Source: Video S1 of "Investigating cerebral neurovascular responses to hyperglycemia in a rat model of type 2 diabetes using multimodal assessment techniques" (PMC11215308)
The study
The authors make rats diabetic with a high-fat diet plus streptozotocin, or briefly hyperglycemic with injected glucose, and compare neural activity and blood flow in their brains with those of control rats.

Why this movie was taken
It shows a control male Sprague-Dawley rat (standard chow, vehicle only), under isoflurane, with the cortex exposed by a craniotomy around bregma. Concentrated (4 M) KCl is applied through a drilled hole to induce cortical spreading depression, a disturbance of brain activity that affects blood flow. The methods put the hole at the lower right of the imaging field; whether this view has the same orientation is not stated. Single panel: a false-colour blood flow map calculated from laser speckle images (660 nm laser), no dye. Blue is low perfusion, red is high; the colour bar runs from 0 to above 6 x 10^4, without units. Recordings last 40 min (2,400 s), analysed at 2 images per second; no clock or scale bar is visible in the supplied frames.

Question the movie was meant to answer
How does blood perfusion across the exposed cortex of a control rat behave over time after KCl, and where?

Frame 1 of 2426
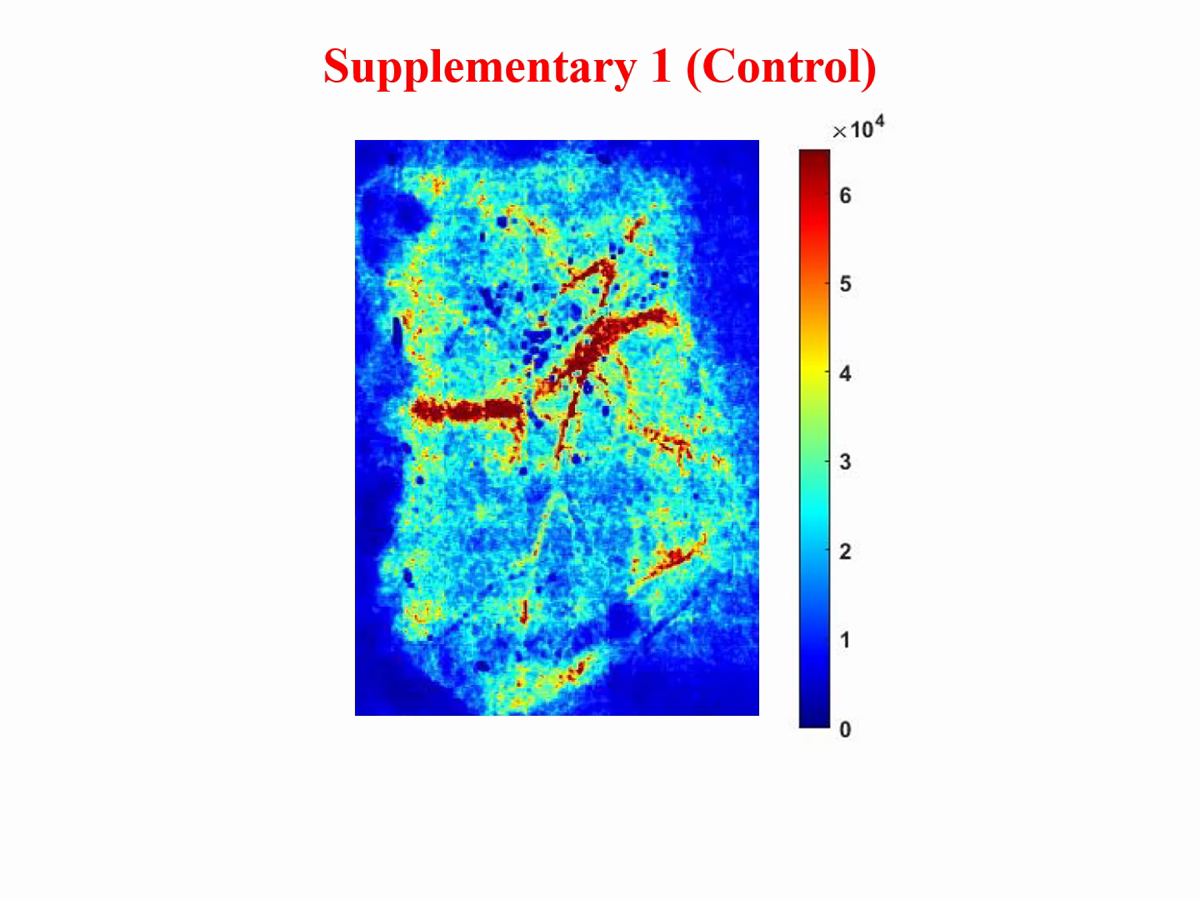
The exposed cortex of this anaesthetised rat is supplied with blood by pial arteries on its surface, which send arterioles down into a capillary bed that drains back into surface veins. Neurons, astrocytes and the vessel wall's smooth muscle and pericytes normally match flow to local activity.

Concentrated KCl is meant to overwhelm that balance. High extracellular K⁺ depolarises neurons and glia, which release more K⁺ and glutamate and recruit their neighbours, so the disturbance spreads through grey matter at a few millimetres per minute in other studies (PMC9714680). Restoring the ion gradients costs much energy, and healthy rat cortex typically answers with a brief dip, a surge of flow and then prolonged low flow, although the dip is not always seen (PMC4979027). The test is whether this control brain does so, and where.

For now perfusion looks like a resting pattern. The large surface vessels carry the fastest flow, near the top of the scale, while the tissue between them sits at roughly 2–3 × 10⁴, lowest, at about 2, across much of the lower cortex. No wavefront is evident, although one frame cannot exclude a response already under way. Arteries and veins cannot be told apart here, and the low-signal margins are probably bone or other tissue outside the window.

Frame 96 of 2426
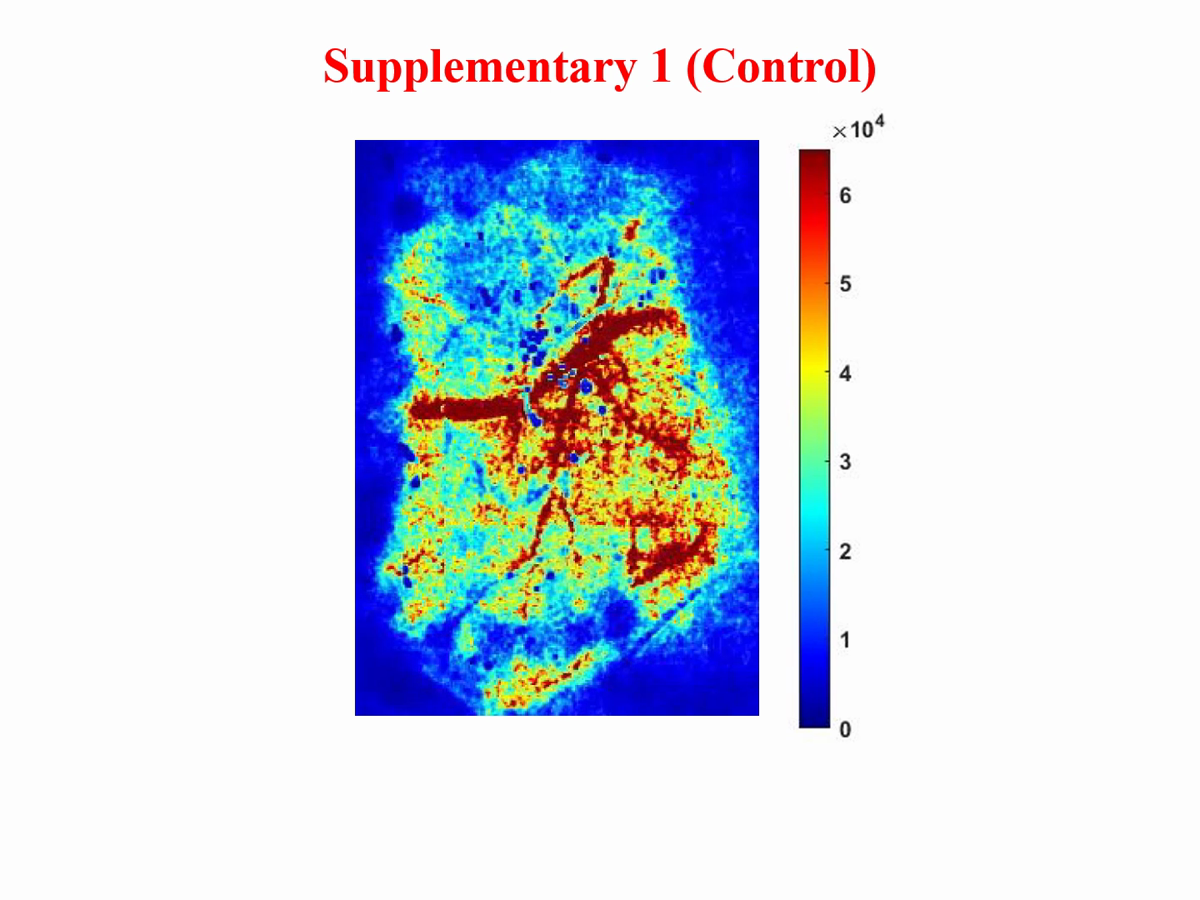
The cortex is mounting a surge of flow that starts beside the short vessel near the lower-right edge of the window, fitting a KCl source on that side if this view matches the methods. Perfusion first sags by about 15–20% everywhere over some 25 s, large vessels included, then recovers across most of the window. Because that sag has no origin or front, it is more likely systemic or optical.

Flow then rises around the short vessel and spreads inward, abruptly at the end, to the main branching vessel. Tissue there goes from about 2–3 to 4–6 × 10⁴. Cortex beyond that vessel does the opposite: after a small rise it falls by about 10–25% over the last 20 s, most clearly toward the far end. A drop ahead of an advancing rise fits the brief hypoperfusion that can precede the surge (PMC9714680), probably from arteriolar constriction, though diversion of blood to the dilated side could also cause it.

Behind the front, depolarised neurons and astrocytes probably release K⁺, nitric oxide and prostanoids that relax arterioles. The main vessel saturates the scale, so feeding arteries may be dilating or veins draining extra blood. The late speed leaves room for conducted dilation to help; flow alone cannot locate the depolarisation front.

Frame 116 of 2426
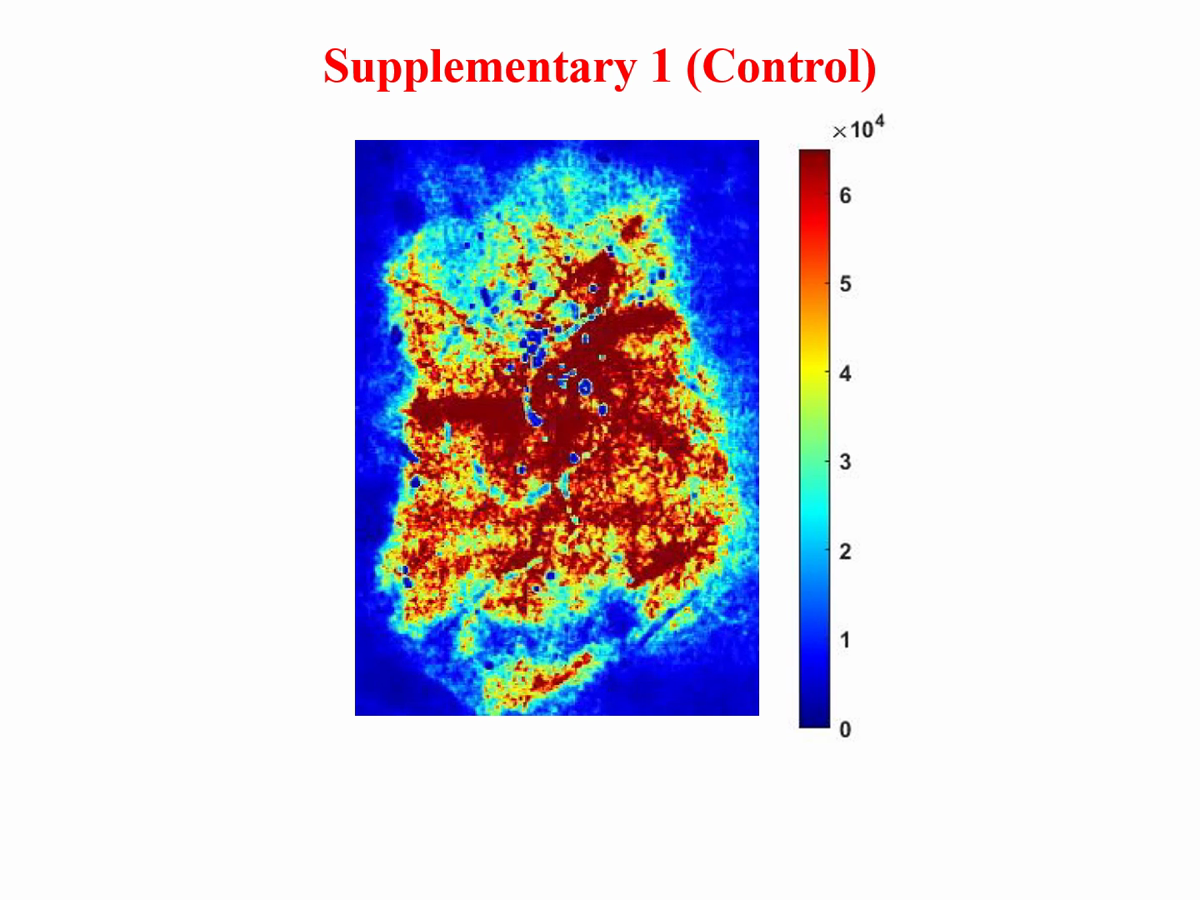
The surge now involves nearly the whole exposed cortex, and it still advances in order. Flow has climbed first around the short vessel, then around the main vessel's branches and the middle of the lower cortex, then in the opposite lower cortex, where tissue goes from about 3–4 to 4–6 × 10⁴. Cortex beyond the main vessel, which had just dipped, follows at about 3–5, with its farthest part lagging.

This graded sequence fits a travelling response better than a rise in blood pressure, which should lift all regions together. If the movie spans 40 min evenly, it takes about 20 s, time for a typical depolarisation wave at 3–4 mm per minute (PMC9714680) to travel little more than a millimetre. Without a scale bar that test is incomplete, and dilation conducted through coupled endothelium and smooth muscle could be running ahead of the depolarisation.

The main vessel's fast-flow band merges with surrounding tissue, consistent with dilation or saturated parenchymal flow. A lower-reading stretch of its lower branch could be constriction, but failed speckle estimates are also plausible.

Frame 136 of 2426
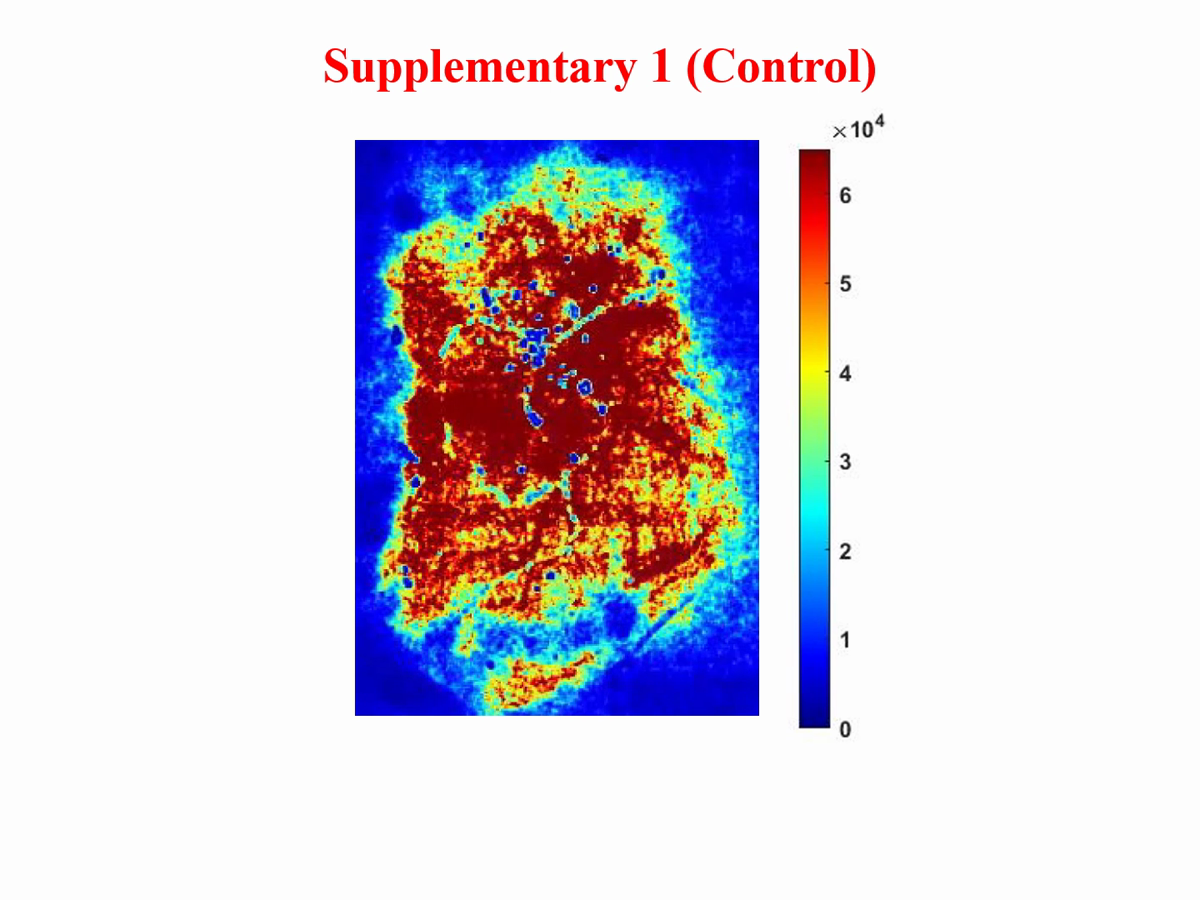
The flow surge is now taking over cortex beyond the main vessel while starting to fade where it began. Tissue beyond that vessel climbs from about 3–5 to 5–6 × 10⁴ or higher, first along the window's side opposite the short vessel, then toward the far end, whose margin still lags. Meanwhile cortex beside and above the short vessel slips in patches to about 4–5. Rise and decline in the same order strengthen the case for a travelling response, because blood pressure alone should not lower one area while raising another. Conducted dilation could still speed its spread.

The early fade probably means that dilators are clearing or arterioles are regaining tone as ion pumps recover; it is too small to call the prolonged low-flow phase.

Thin vessel-like tracks reading about 2–3 also lengthen across both halves. They may be constricting pial arteries, but surging flow around them makes failed speckle estimates equally plausible.

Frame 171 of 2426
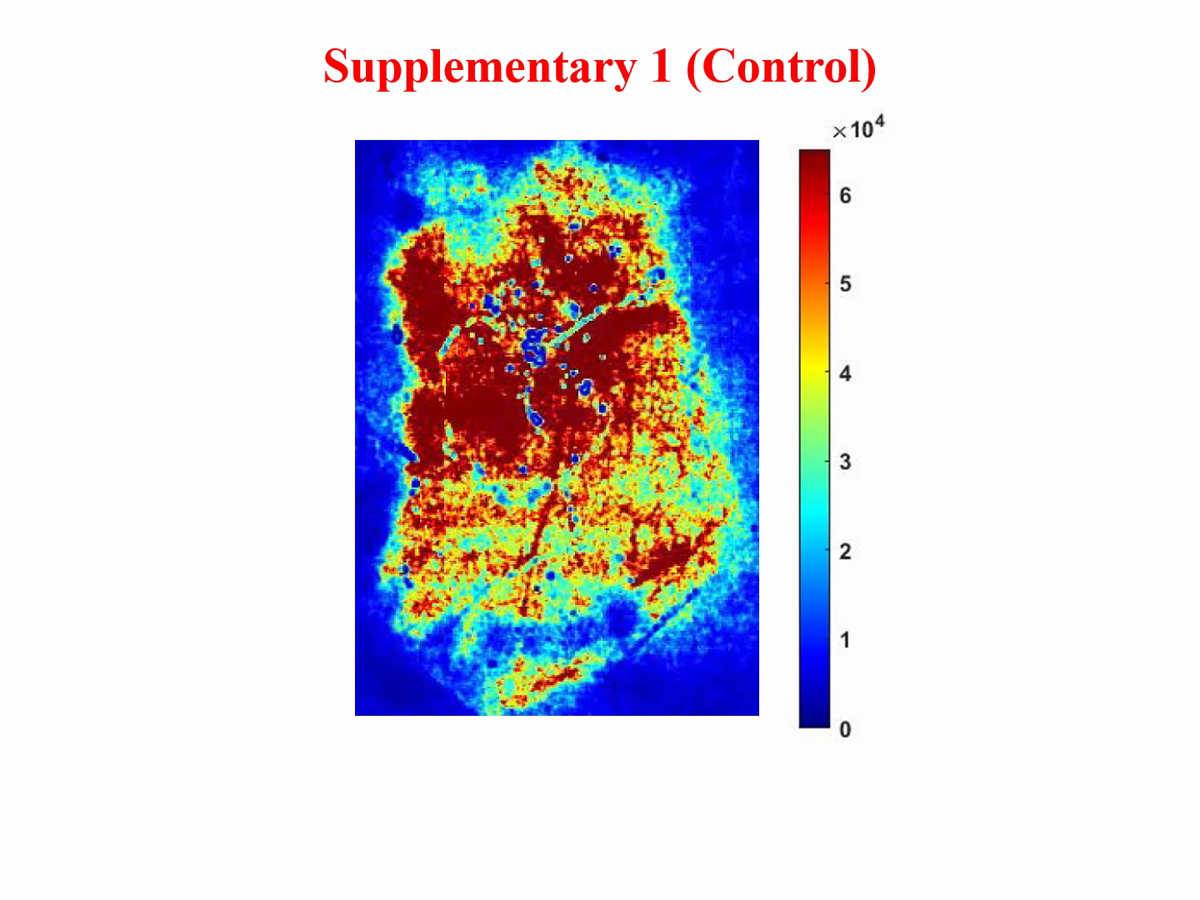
The cortex where the surge began is now returning toward rest, while cortex around and beyond the main vessel stays near peak flow. Beyond that vessel, flow climbs further, including along the lagging far end. The fade then advances from the short vessel's side across the lower cortex, where tissue falls to about 3–5 × 10⁴, with the opposite side holding higher patches longest. This trailing edge, following the earlier rise over about 35 s, strengthens the case for a travelling response. Arterioles are probably regaining tone as pumps clear K⁺, but tissue still sits at or above its resting 2–3, so this is not yet low flow.

One patch near the far end breaks the order, rising above 5 and then dropping late and quickly to about 2–3. Local constriction is possible, as is an optical change at the window's edge.

As tissue flow falls, a lower vessel branch stands out as fast-flowing and nearby low-reading tracks fade. That favours failed speckle estimates there, though relaxing constriction remains possible.

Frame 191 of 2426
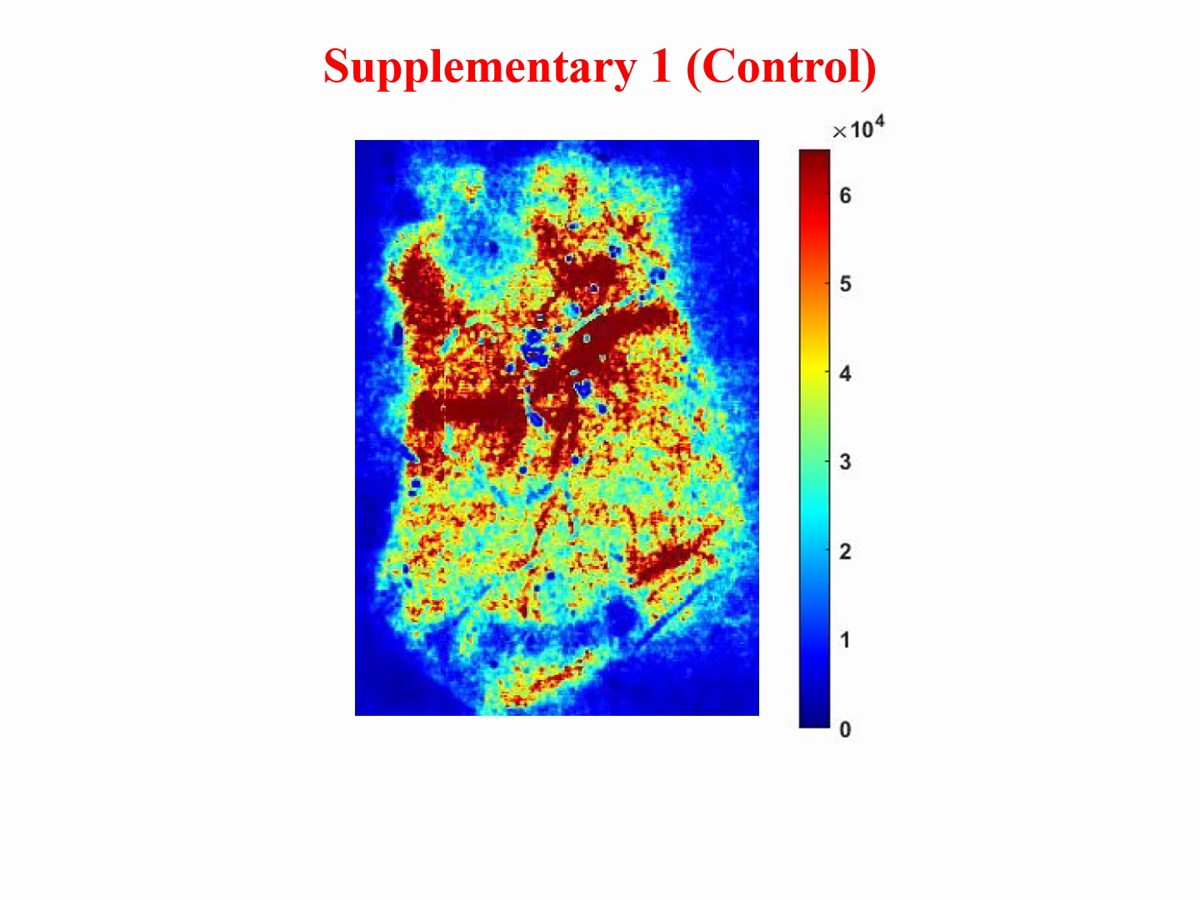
The surge is now fading around and beyond the main vessel too, so the cortex is drawing down its extra flow almost everywhere. Over about 20 s, peak-flow tissue breaks up on both sides of that vessel and drops to about 4–5 × 10⁴ in many places, while the lower cortex settles nearer 3–4, approaching rest. Last to hold are the opposite side and a central area toward the far end, which also rose late. That order fits a travelling response, but such widespread decline suggests arterioles are also regaining tone together, or pressure is falling.

The main vessel and its branches stand out again because tissue flow falls around them, so their earlier merging was at least partly saturated parenchymal flow.

The low patch near the far end widens to about 1.5–2. A near-zero streak appears there, shifts and becomes a spot within seconds, which vessels would not do. Fluid or an object on the surface is therefore likelier than constriction, though constriction beneath it cannot be excluded.

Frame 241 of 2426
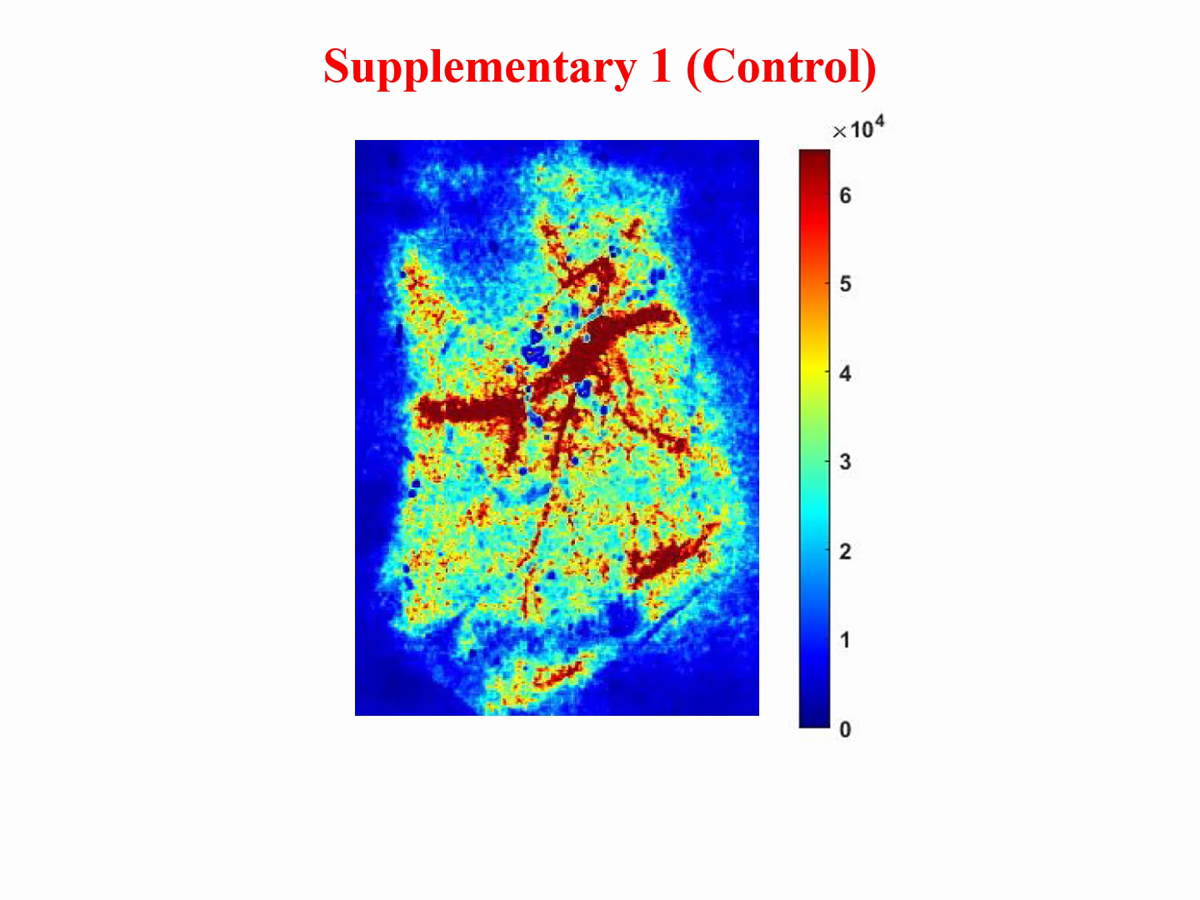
The cortex around and beyond the main vessel is drawing down most of the surge, and tissue flow there falls from about 4–6 to 2.5–4 × 10⁴. Most of the fall comes in the first 25 s or so, then it slows. The opposite side and the central far-end area, which peaked late, hold high patches longest. Meanwhile the lower cortex, which recovered earlier, stays near 3–4. That weakens the last note's falling-pressure idea, since pressure should have lowered both regions; arterioles regaining tone locally, as K⁺ and other dilators clear, fits better.

The main vessel still saturates the scale, and a side branch toward the short vessel's side becomes a continuous fast-flow line. Its reading rises while nearby tissue falls, suggesting recovered speckle estimates or a real flow increase, perhaps venous drainage.

Recovery is incomplete: most tissue still flows about a third or more above its first-frame level, so arterioles have kept part of their dilation and low flow has not appeared. Only the far-end patch deepens and spreads, to about 1–1.5; surface fluid and local constriction both remain possible.

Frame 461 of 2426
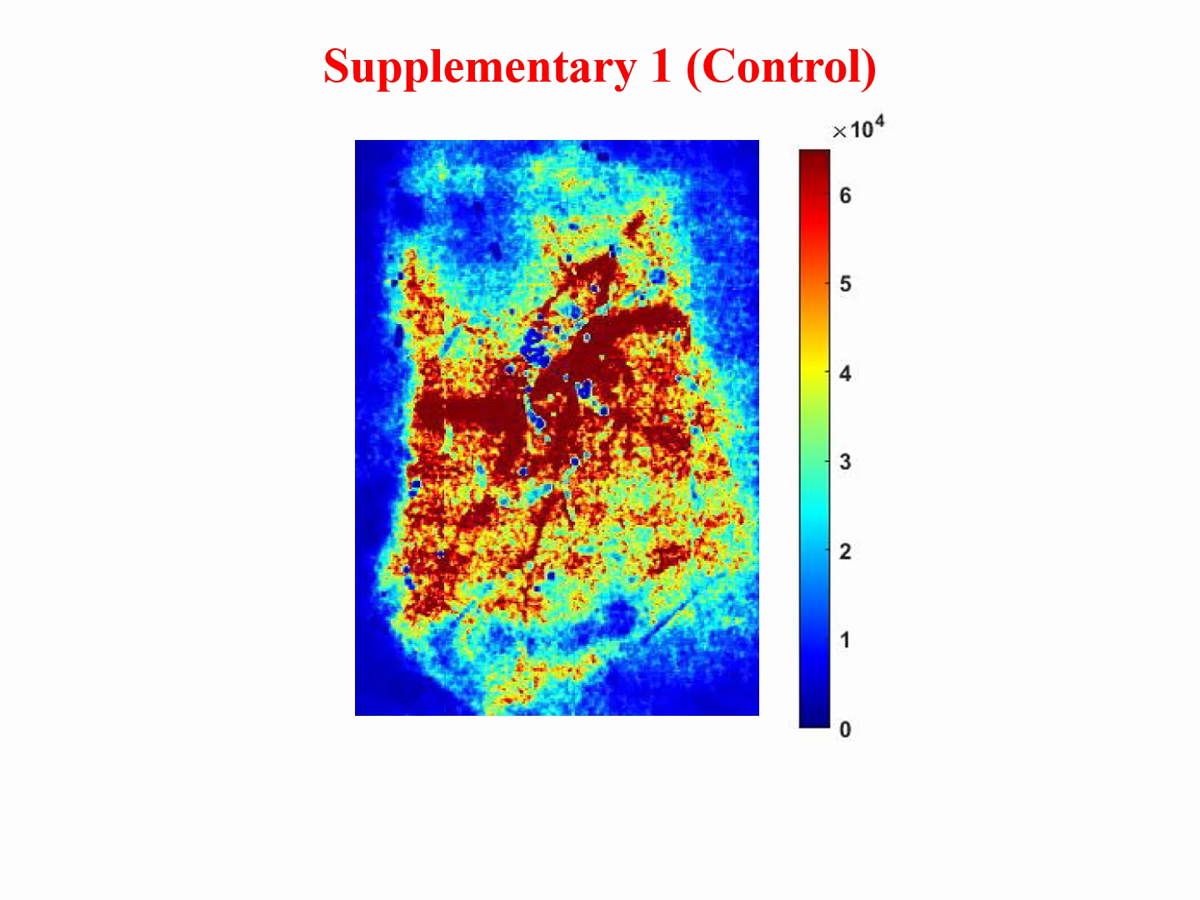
The cortex is launching a second flow surge after several minutes of slow recovery, probably because KCl still in the hole has set off another depolarisation. Repeated waves are common under sustained KCl in other studies, and here the surges come about 6 min apart if time runs evenly, long enough for neurons to rebuild ion gradients and become excitable again.

Tissue first settles at about 2.5–3.5 × 10⁴, around a fifth above its starting level, so prolonged low flow never develops. Then, over the 50 s or so before the surge, flow falls locally: the lower cortex on the short vessel's side drops by nearly a fifth and the short vessel itself by about a quarter, while cortex beyond the main vessel barely changes. This fits the brief constriction that can lead a depolarisation wave (PMC9714680), and it marks that side as the origin.

Flow turns upward there and below the main vessel first, then jumps to 5–6 or higher around that vessel and across the opposite lower cortex; cortex beyond follows and the far end has risen least. The short vessel's side itself reaches only about 4–5. Even the low-signal margins brighten slightly, so blood pressure or an optical change may add to the rise.

